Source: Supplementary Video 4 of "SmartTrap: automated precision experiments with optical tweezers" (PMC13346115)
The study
The authors build an optical tweezers instrument with two counterpropagating lasers, microfluidics and neural-network image analysis, and program it to run experiments without an operator. One application uses human red blood cells, freshly drawn and diluted in a low-osmolarity buffer with glucose so that they inflate and become nearly spherical. Laser power is set in steps, from about 5 to 80 mW per laser in the sample.

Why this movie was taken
It documents the red blood cell protocol. It is a screen recording of the control software. The large grey panel is the live brightfield camera view, with no fluorescent marker; the laser propagation axis is along the viewing direction. Red circles are software overlays marking detected objects. Control panels surround the view (laser position and current, motors, microfluidic pressures). Black windows at right plot live signals, including laser A power; the lower plot's label is hard to read. The clock at top right runs from 00:00 to 32:58, apparently minutes:seconds; playback is accelerated. No scale bar is shown.

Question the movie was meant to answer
How does the instrument handle and measure red blood cells when running by itself, and what happens to the cells in view over time?

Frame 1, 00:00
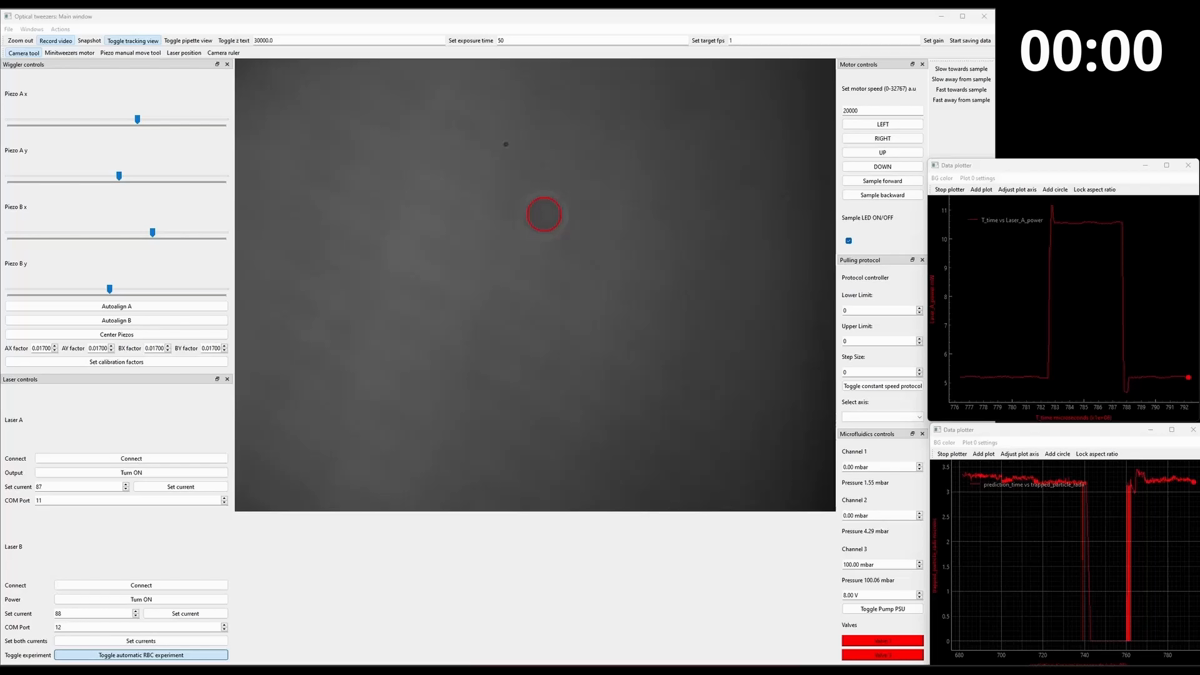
The system is a single human red blood cell held by two opposed laser beams. The cell has no nucleus, and its haemoglobin-rich cytoplasm refracts more strongly than the buffer, so light can trap it. Water entering in the low-osmolarity buffer has swollen it from a disc toward a sphere, leaving little spare membrane. Its lipid bilayer is backed by a spectrin–actin network that resists shear and recoils elastically. In optical stretching generally, light crossing the surface pulls the membrane outward along the beams. Because volume stays nearly constant over brief loading, the cell should narrow across them. Here the beams run along the view, so stiffness must be read from a shrinking radius, with elongation itself unseen.

The automatic protocol is already running. One faint, round cell sits in the detection circle at low load: laser A is near 5 mW after a plateau near 10.5 that lasted five seconds. The lower plot is labelled trapped-particle radius in microns and now reads about 3.2–3.3, plausible for a swollen cell. An earlier trace belongs to a previous cell: it dips from about 3.3 to 3.22 µm for roughly five seconds, returns to about 3.28, then drops to about 3.19 and stays there until it falls to zero and a new trace begins. The first dip lasts as long as the power plateau, so it probably records a pull and elastic recovery; the second, lasting drop could be incomplete recoil, volume loss or a focus shift.

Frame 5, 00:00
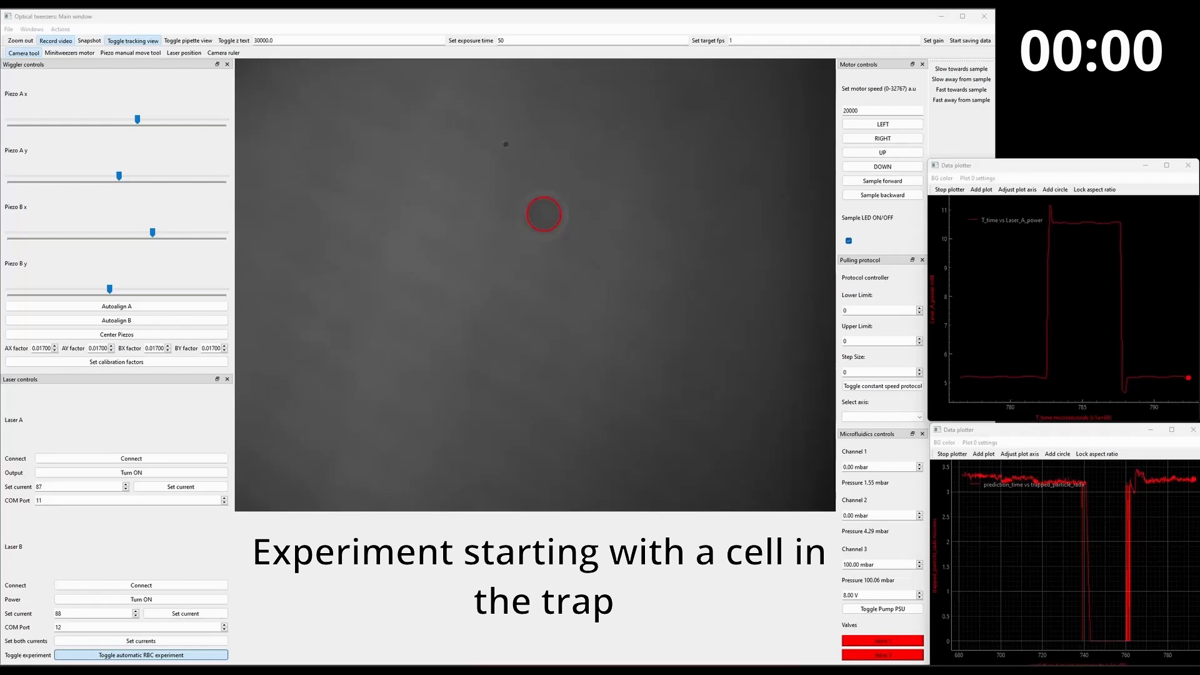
The red blood cell stays held at low load, with no visible change in shape or position, and the caption confirms that the run starts with a cell already in the trap. Laser A remains near 5 units, so light is pulling only weakly on the membrane and the spectrin network is probably close to its resting shape. The radius trace stays near 3.2–3.3 µm, giving a baseline for later loading.

If the two plots share a time base in seconds, this cell was captured before the roughly 5-second power plateau, so it has already felt a brief, mild step. Its radius shows no clear lasting shift afterward. That would fit elastic recoil, but a narrowing this small could also be lost in the tracking noise, so the trace does not yet establish how stiff the cell is.

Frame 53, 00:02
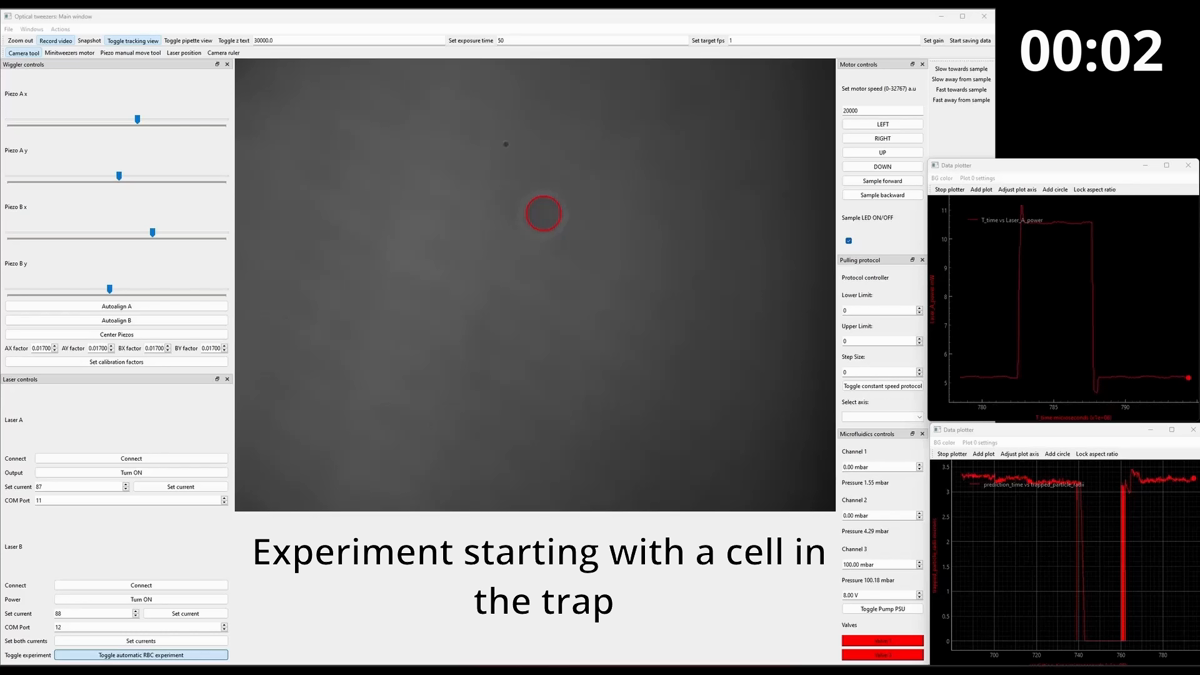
The red blood cell remains in its low-load resting state: laser A stays near 5 units, the measured radius holds around 3.2–3.3 µm, and the cell neither drifts nor changes shape visibly. The power trace advances about two seconds while the clock does the same, which supports reading its axis in seconds.

On that scale, the earlier step to about 10.5 ended roughly seven seconds ago. In other work, red cells recover their shape within a few tenths of a second after brief deformation, as the spectrin network recoils against membrane and haemoglobin viscosity. Any elastic strain from that step has therefore probably gone. The steady radius also gives no sign of rapid swelling or shrinkage, so the cell is probably close to osmotic balance with the buffer, although two seconds is too short to exclude slow volume change.

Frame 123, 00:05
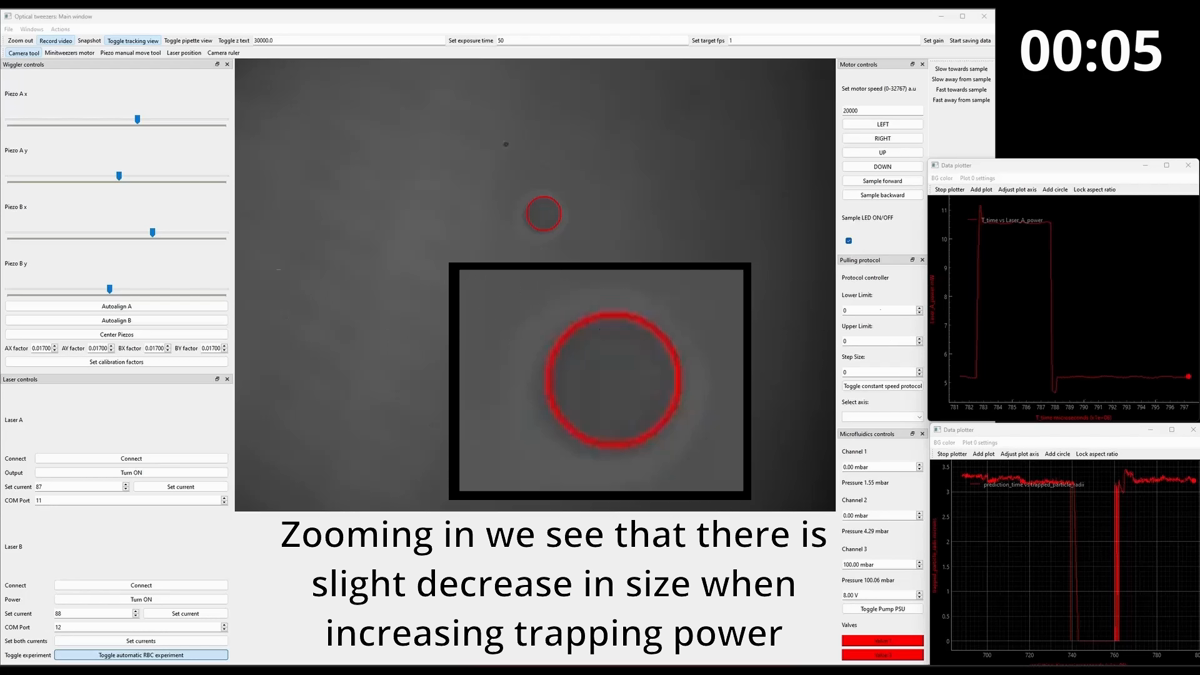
The red blood cell is still resting under light load: laser A stays near 5 units, the radius trace holds around 3.2–3.3 µm, and the cell does not drift. The enlarged view shows a round, evenly grey body, as expected for a swollen cell without a nucleus. The caption says the cell shrinks slightly as power rises, which supports reading a smaller radius as narrowing across the beams, but no power step occurs in this interval.

If the cell is close to a sphere, a 3.25 µm radius gives about 133 µm² of membrane around 144 fL. Human red cells typically have about 135 µm² of membrane around 90 fL, so water has probably used up nearly all the spare area. Further elongation would then need fluctuations smoothed out or the bilayer stretched, and bilayers tolerate only a few percent of area growth. That could help keep the response slight, alongside spectrin's shear resistance.

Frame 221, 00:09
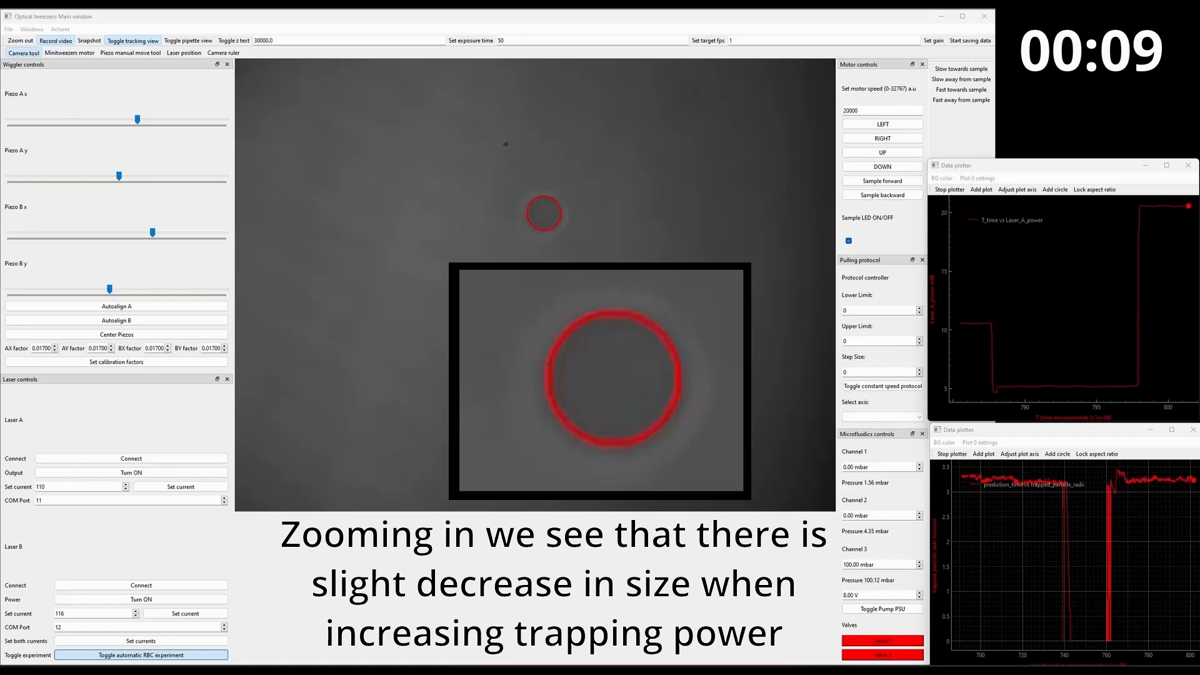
The red blood cell is now loaded about four times harder: after roughly ten seconds of rest, laser A jumps from about 5 to 20.5 mW, in well under a second, and holds there for about three and a half seconds. The cell stays centred and round, and averaged over this hold its outline differs from rest by less than 1%.

Red cells in other work deform within a few tenths of a second, so most of the elastic response has probably already occurred. Any narrowing across the beams is therefore below 1%. That is reasonable: I estimate only a few piconewtons of outward pull at each pole, a load that spectrin shear resistance and a nearly taut membrane could largely balance. The caption's slight decrease is not resolved here. Rest at 5 mW between steps of about 10.5 and 20.5 suggests the protocol lets the network recoil before each stronger pull.

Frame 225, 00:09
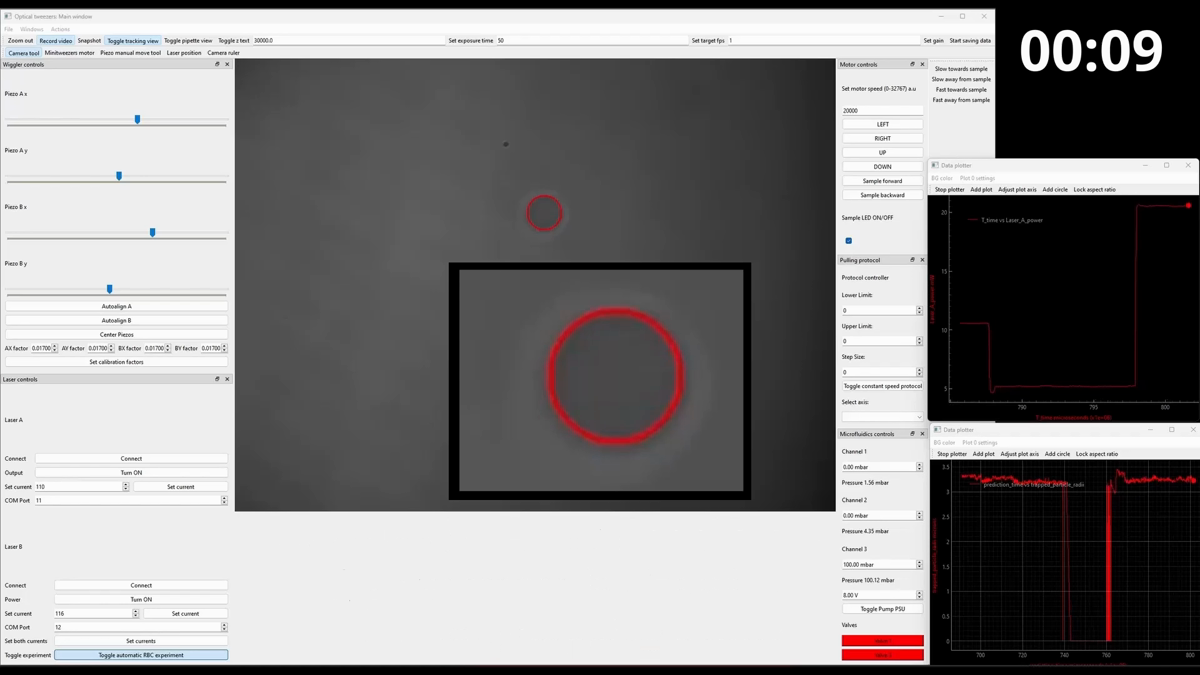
The red blood cell stays under its higher load of about 20.5 mW with no visible change in shape. The power trace advances only a fraction of a second, and the radius still holds near 3.2–3.3 µm. The cell's outline shifts by no more than the tracking noise, and the caption disappears without any event in the cell.

Nearly four seconds after the step, the cell shows neither delayed narrowing nor escape from the trap. This fits a spectrin network and nearly taut bilayer that have probably already settled into balance with the optical pull. Slow creep, as skeletal links rearrange under load, is not apparent, but so short an interval cannot exclude it. The steady radius also gives no sign of rapid water loss or membrane rupture at this power. Stiffness remains unresolved until a stronger step produces narrowing that exceeds the noise.

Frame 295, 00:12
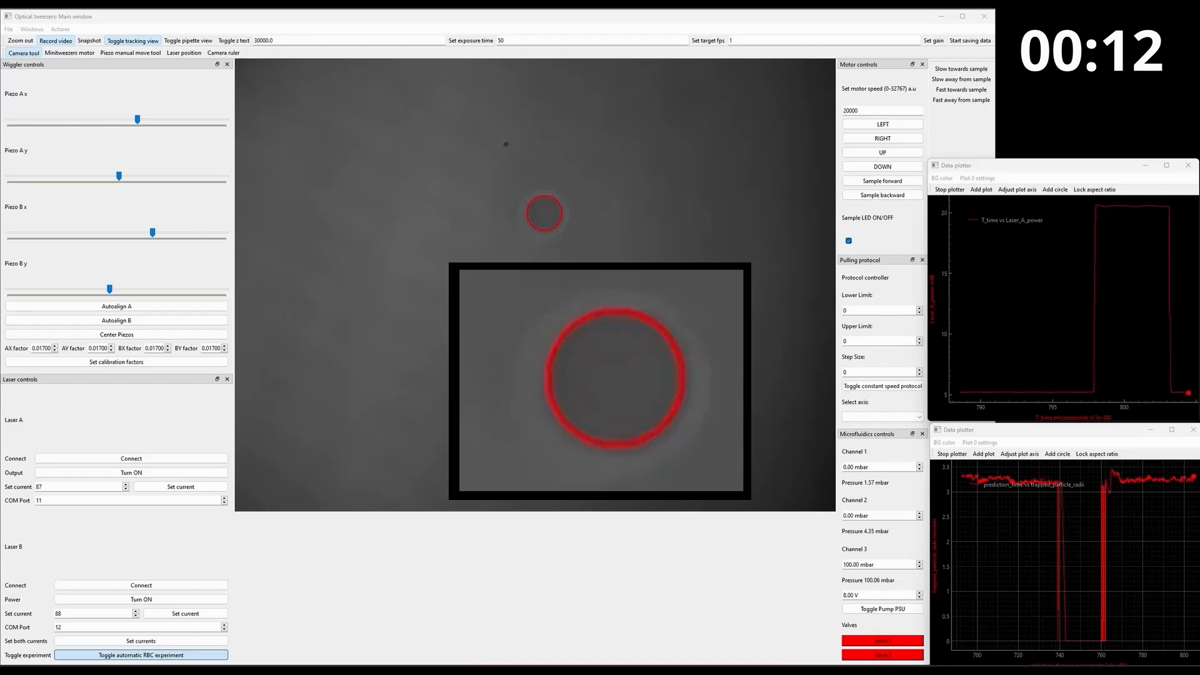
The red blood cell has been unloaded: laser A falls from about 20.5 back to 5 mW after a five-second hold, and by the current frame the cell has had about one and a half seconds to recover. It remains round and trapped, so even the weak beams are enough to hold it. Averaged over the frames before and after unloading, its outline is the same to within 1%, and the radius trace stays near 3.2–3.3 µm. Recoil of the spectrin network should push the cell's equator outward, but if any stretch occurred at 20.5 mW it was too small for its release to show.

The cell shows no lasting narrowing, which argues against appreciable creep of the skeleton or net water loss during this load. The return to 5 mW also strengthens the reading of a pull-and-rest cycle, in which each stronger pull would start from a relaxed cell.

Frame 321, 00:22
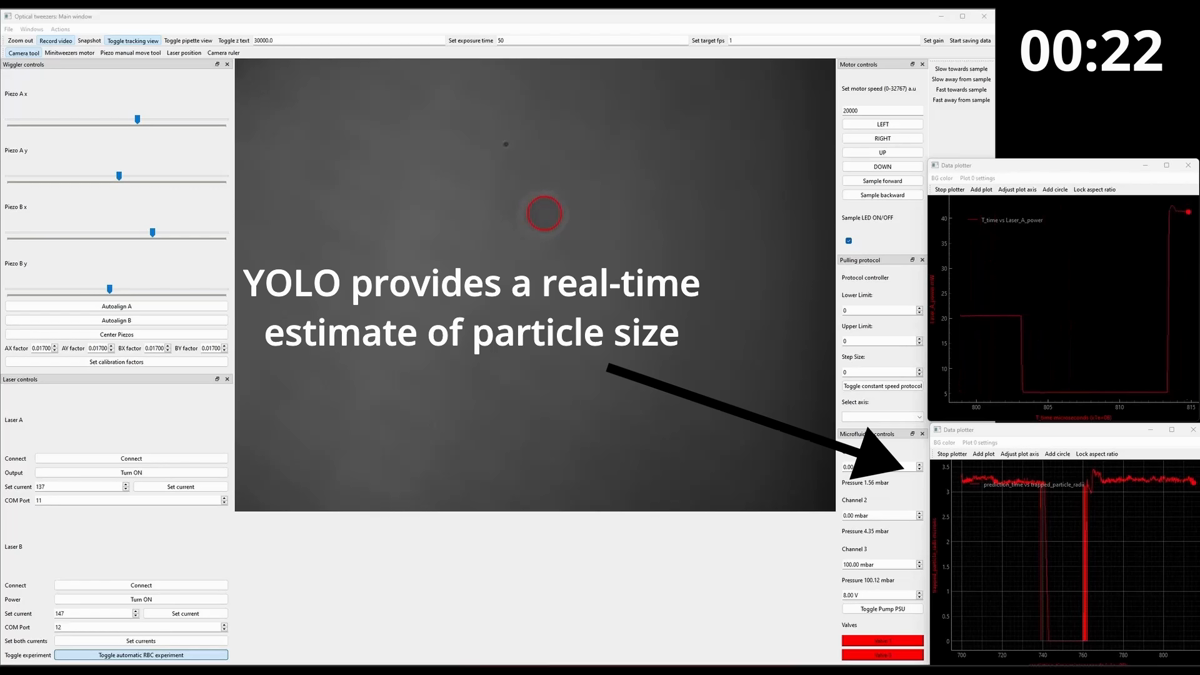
The red blood cell has rested for about ten seconds and is now loaded at about 41 mW, roughly double the previous pull. Laser A overshoots slightly during the rise, then settles; about 1.5 seconds after the step, the cell remains round and firmly trapped. Optical pull scales with power, so its membrane should carry about twice the earlier stress. The caption confirms that the lower trace estimates cell size: its latest values lie near 3.2 µm, at the lower side of the resting band but not clearly outside the noise.

The outline is no visibly smaller than at rest. Any narrowing is therefore still slight, probably because sheared spectrin and a nearly taut bilayer limit elongation. The steady size through the rest also argues against rapid net water exchange. Loads of about 10.5, 20.5 and 41 mW show an approximate doubling series, with rest between pulls.

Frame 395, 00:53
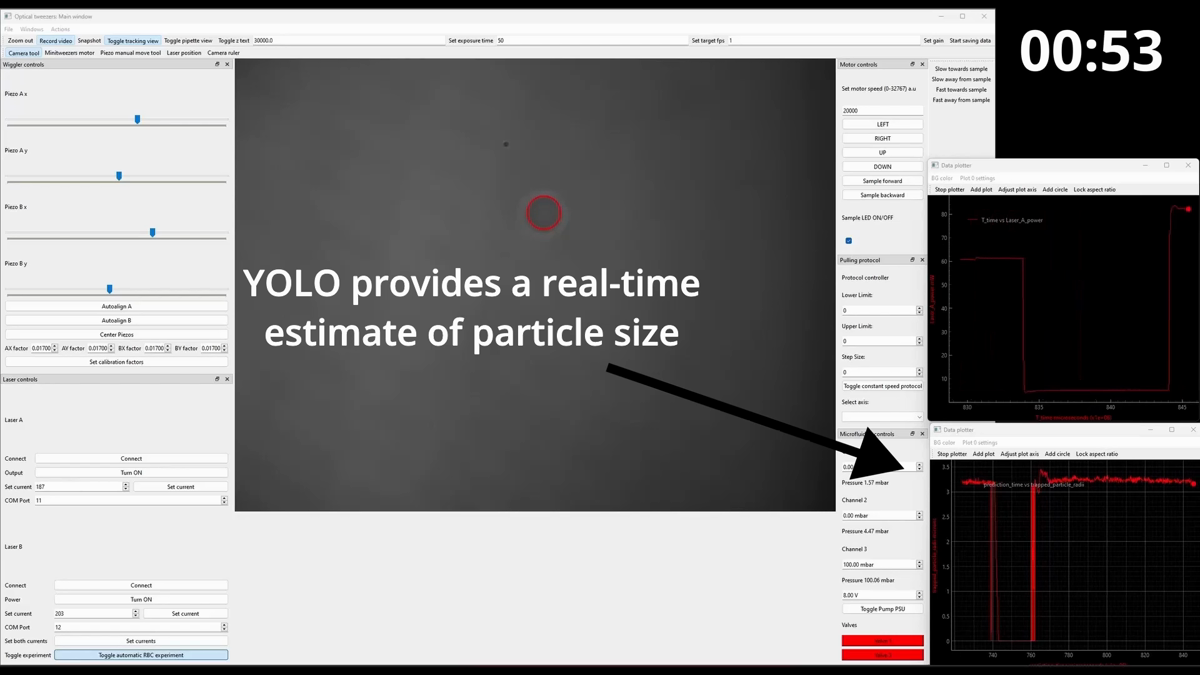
The red blood cell has gone through a further rest and a pull at about 61 mW, under which its radius did not measurably change. After another ten-second rest it is now about one second into its strongest load so far, near 82 mW, roughly sixteen times the holding power. It now begins to yield: the newest radius values lie near 3.17 µm, against about 3.21–3.22 µm during the preceding rest. That 1–2% narrowing is small, but both the trace and the outline show it, and it has the sign expected if the beams lengthen the cell along the viewing direction at nearly constant volume.

After each earlier pull the radius lies in its resting band, so the spectrin network has probably behaved elastically, with little creep or water loss. The cell remains round and trapped, without the fading expected if haemoglobin escaped through a ruptured membrane.

My doubling series was wrong: above 20.5 mW, the load rises by about 20 mW per step.

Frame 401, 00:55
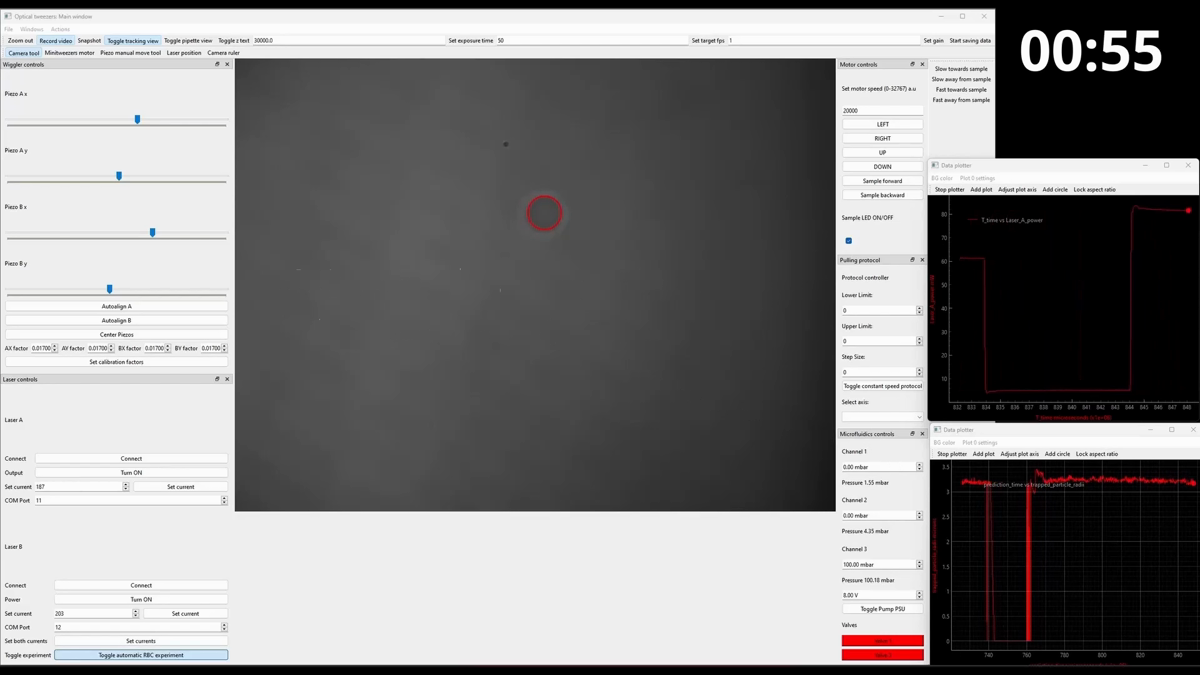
The red blood cell is holding a steady shape under its strongest load: laser A stays near 82 mW, now more than three seconds after the step. The radius remains near 3.17–3.18 µm, about 1% below its resting value, with no further narrowing. The cell therefore deformed quickly and then stopped, as expected once spectrin tension balances the optical pull. Clear skeletal creep would show as continued shrinkage, but the tracking noise could hide a slow drift.

A 1% narrowing at constant volume implies about 2% elongation along the beams, which on a near-sphere needs only about 0.02% more membrane area. Smoothing thermal ripples could probably supply that, so I overstated the bilayer's few-percent area limit as a brake; spectrin shear and membrane tension are likelier ones. The cell stays round, grey and trapped, giving no sign of lysis.

